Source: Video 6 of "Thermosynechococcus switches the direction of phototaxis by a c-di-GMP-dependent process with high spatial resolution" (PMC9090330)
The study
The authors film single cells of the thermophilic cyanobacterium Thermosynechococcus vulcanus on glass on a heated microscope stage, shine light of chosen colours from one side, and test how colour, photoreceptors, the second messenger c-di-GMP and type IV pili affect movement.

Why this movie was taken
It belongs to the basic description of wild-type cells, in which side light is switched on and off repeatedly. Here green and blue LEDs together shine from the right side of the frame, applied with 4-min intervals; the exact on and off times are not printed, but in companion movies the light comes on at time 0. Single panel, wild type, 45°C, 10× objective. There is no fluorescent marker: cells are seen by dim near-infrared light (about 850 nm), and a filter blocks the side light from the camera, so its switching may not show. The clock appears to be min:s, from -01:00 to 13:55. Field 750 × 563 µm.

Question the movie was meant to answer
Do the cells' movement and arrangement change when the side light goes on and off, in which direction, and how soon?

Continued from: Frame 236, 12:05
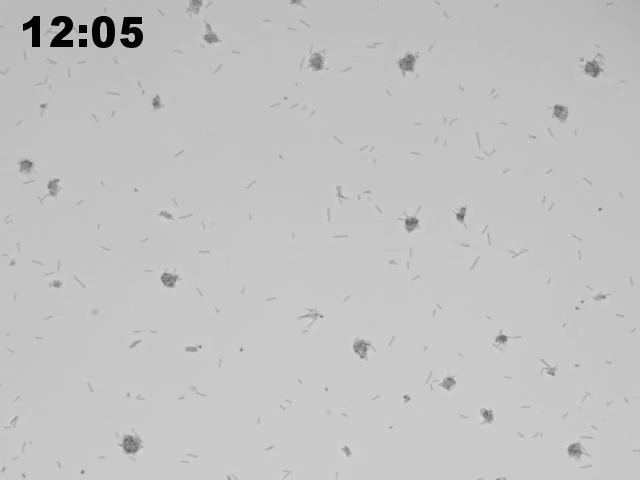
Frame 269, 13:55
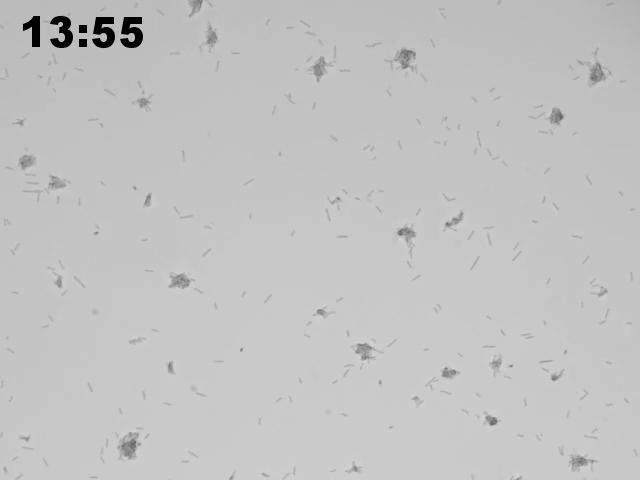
Almost two minutes into the second dark period, the cells remain active but have lost their shared retreat. Most large clumps end within about 15 µm of where they were at 12:05, some nearer the lamp, some farther and some displaced sideways; in light they covered about 100 µm in a similar time. Some smaller groups wander 25 to 30 µm. The directional bias has therefore been switched on and off twice, with little memory.

Isolated rods again pass through a quiet phase: they move at only about 0.2 µm/s until about 12:45, then partly recover to 0.3 µm/s without the light. The timing matches the first switch-off, so pilus activity probably dips when the signal ends and then readjusts to darkness.

Many clumps splay widely by about 13:00, spreading rods on all sides, as they did after the first switch-off, so a light-off effect on cohesion is likely. Several draw in again by 13:55, however, so adhesion is not simply fading; rebalanced pilus pulls, with or without a fall in c-di-GMP, could explain both. One clump near the middle creeps toward nearby rods and ends with a tail reaching them, so undirected crawling still builds contacts.

Compact single spots become fewer, probably because upright cells lie down.

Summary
Thermosynechococcus cells crawl by pulling on type IV pili, unseen here, and photoreceptors probably bias which side pulls. At -01:00 single rods and small loose groups lie at all angles, crawling at about 0.8 µm/s without a shared direction. When green and blue side light comes on (00:00 to 04:00, then 08:00 to 12:00), they first gather: within about 30 to 40 seconds the number of separate cells and groups falls by about a quarter. They then move away from the lamp, negative phototaxis: clumps at about 1 µm/s, many isolated rods with a weaker bias, and no clear adaptation. After each switch-off the shared direction goes within about 15 seconds. Isolated rods also slow to less than half speed for some 40 seconds, then partly or largely recover without direction. Many clumps splay, and some later tighten.

Light-triggered gathering, collisions, fusion and persistent contacts turn the dispersed population into fewer, larger clumps by 13:55. Blue light decides direction and lasting clumping, perhaps by raising c-di-GMP, which was not measured.

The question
The movie clearly answers direction and reversibility: clumps, and more loosely isolated rods, move away from the lamp in light and lose that shared direction in darkness, twice. Between 09:45 and 11:00 several clumps retreat about 85 to 105 µm, while some isolated rods stay put, excluding drift. From 12:05 to 13:55 most large clumps end within about 15 µm of their starting places. In companion movies green light alone sends cells toward the lamp, so the added blue reverses them.

Timing is also answered: gathering starts within 10 to 30 seconds, bias appears after about 30 to 40 seconds (00:40 and 08:30) and is full by about 01:10 and 08:40, and it fades within about 15 seconds of switch-off.

Arrangement changes too. The sharp drop in separate groups at both onsets ties gathering to light. A companion green-light movie with more cells gathers at onset but keeps few large clumps, so collisions alone do not explain lasting clumps. Receptors, c-di-GMP and pili are untested here.

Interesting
1. Clumps retreat while many isolated rods stay put; one long rod holds its place from 08:05 to 13:55. Lone rods can respond: about 62% of moving ones head away in the first light period. The share that barely move grows from about a quarter then to over half in the second, perhaps because mobile cells have joined clumps. The contrast is clear, the cause uncertain. Track single cells at several densities, with viability and pilus labels.

2. Cells slow sharply at both switch-offs, then recover in darkness, while clumps splay and some tighten again. Green-only cells slow and recover in the same way, so probably any directional light drives pilus activity and its loss needs a reset. I am confident of the slowing, less so of its cause. Measure pilus cycles and clump area over many switch-offs, alongside a c-di-GMP reporter and in pilus-retraction mutants.

3. Compact single spots alternate with flat rods within about five seconds, and they nearly vanish within 10 seconds of the first onset before returning. A close-up companion movie shows one rod alternating between upright and flat as it travels, so cells probably stand on one pole. I am confident of the posture and unsure of its role. High-magnification imaging with labelled pili could show whether tipping precedes turning or travel.

